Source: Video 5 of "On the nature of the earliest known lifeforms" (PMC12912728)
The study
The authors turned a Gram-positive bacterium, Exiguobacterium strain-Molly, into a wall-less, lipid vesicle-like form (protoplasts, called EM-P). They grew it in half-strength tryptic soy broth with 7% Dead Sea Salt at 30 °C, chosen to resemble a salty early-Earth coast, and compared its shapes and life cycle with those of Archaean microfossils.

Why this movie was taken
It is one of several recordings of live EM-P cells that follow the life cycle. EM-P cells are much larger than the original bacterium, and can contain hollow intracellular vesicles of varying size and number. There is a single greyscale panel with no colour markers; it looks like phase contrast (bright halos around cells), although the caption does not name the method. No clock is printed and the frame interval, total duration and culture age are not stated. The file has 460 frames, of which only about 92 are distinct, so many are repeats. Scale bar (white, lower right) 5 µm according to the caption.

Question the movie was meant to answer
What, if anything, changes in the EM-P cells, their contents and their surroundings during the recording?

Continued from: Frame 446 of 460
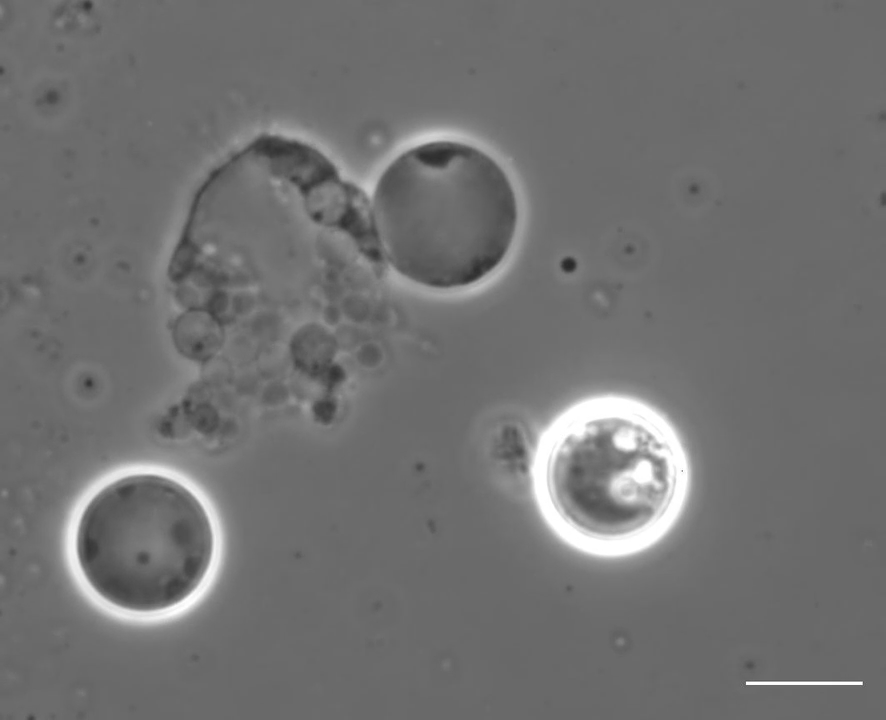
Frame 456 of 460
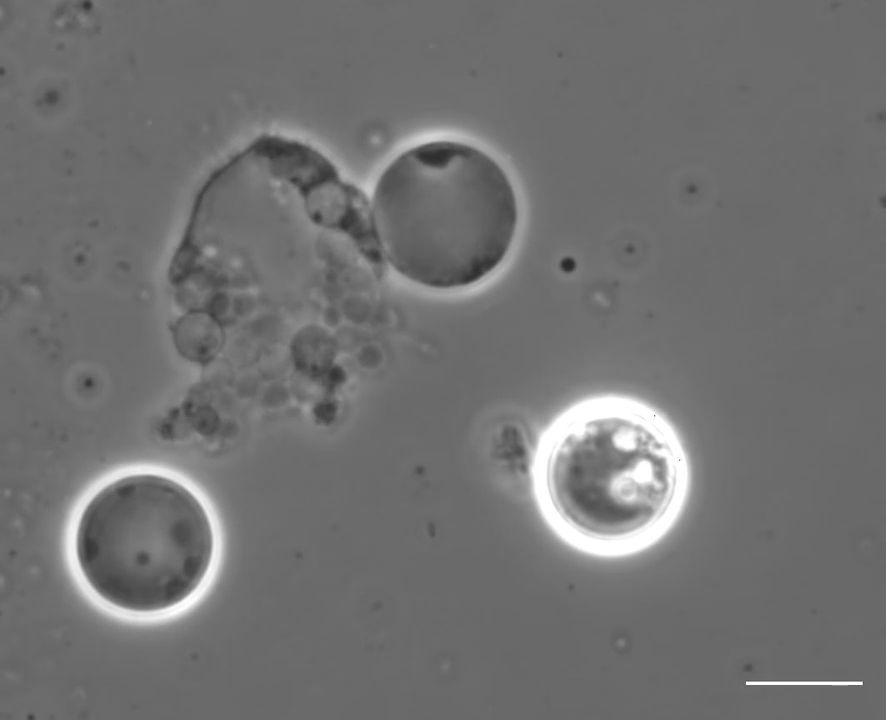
The remnant of the opened protoplast adds no new event as the recording nears its end. The crown does not measurably move, while vesicles and dense bodies creep toward the opening by no more than about 0.1 µm, close to the limit of what can be measured. Particles ahead of the opening move about 0.15 µm away, and the hollow sphere stays put. The beads and streaks behind the crown also stay put, as expected for tethers fixed to the glass.

The slackened membrane therefore neither reseals nor rounds up again, and the released vesicles keep their outlines within a loosely connected cluster. Whether weak membrane tension or a local current drives the movement remains unresolved, as does whether the vesicles are viable offspring: none is seen to grow or divide. The attached sphere and haloed cell do not visibly change, so the collapse remains confined to one cell and has not triggered visible rupture in its neighbours.

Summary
EM-P cells have no wall, so membrane and osmotic balance alone maintain their shape. The largest protoplast already appears open at frame 1, so its rupture was not recorded. Through frame 206 it slowly passes vesicles and dense bodies out of its unsealed side, while its dome leans, narrows and then sinks. Between frames 206 and 211 the crown drops about 1.8 µm and the contents move 2-3 µm; a recording gap is likelier than a burst. Afterwards the remnant moves on slowly, first with contents ahead of the membrane, then by frames 386-446 with both moving together. By frame 456 the crown has sunk about 3.6 µm, the dome has narrowed from about 10.7 to 9 µm, and its flank has slackened. From about frame 300 the retreating membrane leaves beads and streaks behind it, probably tethers on the glass. The facing hollow sphere is carried about 6.5 µm, turning about 33°, then nearly stops by frame 386. Spreading and backward-moving particles favour local flow, perhaps driven by membrane tension, though a current may contribute. No clock is shown, so rates are unknown.

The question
Partly answered. One of four cells changes clearly: the largest protoplast collapses and releases intact internal vesicles (compare frames 1, 206, 326 and 456). Its large pale lumen is close to the medium's contrast throughout; what fades is its halo and the brightness of its vesicles. Its surroundings also change, with the hollow sphere and particles displaced and tethers left behind. The hollow sphere keeps its size, and the attached sphere and intensely haloed cell show no rupture or division. The movie does not show how the opening formed, whether vesicles form by membrane infolding, or whether released vesicles live or grow. In Listeria L-forms, most internal vesicles survive collapse of the mother cell, but only a fraction show metabolic activity while still inside it (PMC3368840). The movie therefore supports release by parental collapse, but cannot separate reproduction from lysis.

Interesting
1. The opened membrane neither reseals nor rounds up, and its crown becomes pointed while beads and streaks behind it stay fixed. In two later recordings of the same four cells (Videos 6 and 7) these grow into branching threads that hold the remnant by a strand, so adhesion to the glass probably helps keep the shell open. Pores in neutral lipid vesicles usually close quickly, but charged membranes have lower edge tension and can stay leaky or collapse into tubes (PMC8188222), so lipid composition may contribute. Fairly sure of the threads, unsure of their cause. Test with a membrane dye and non-stick glass.

2. Vesicles at the opening fade steadily from frame 1, and the brightest is slightly darker than the medium from frame 211 onward, while a vesicle under the crown stays bright. The lasting, position-dependent loss points to removal of the surrounding dense cytoplasm, or to solute exchange, more than to defocus. In Listeria, primary internal vesicles look like the medium, while the smaller vesicles inside them look like cytoplasm and can be viable (PMC5123018). Moderately sure of the loss, unsure of its cause. Test with quantitative phase z-stacks, an impermeant dye and DNA staining, followed by culture of isolated vesicles.

3. Dense patches in the travelling hollow sphere keep their mutual arrangement while the whole sphere turns about 33°, mostly by frame 211. They therefore turn with the cell, and may be anchored to the membrane or set in stiff cytoplasm. The attached sphere's patches also persist, with little turning. Fairly sure of the rotation, unsure of what holds the patches. Test with DNA, protein and lipid stains and patch tracking.

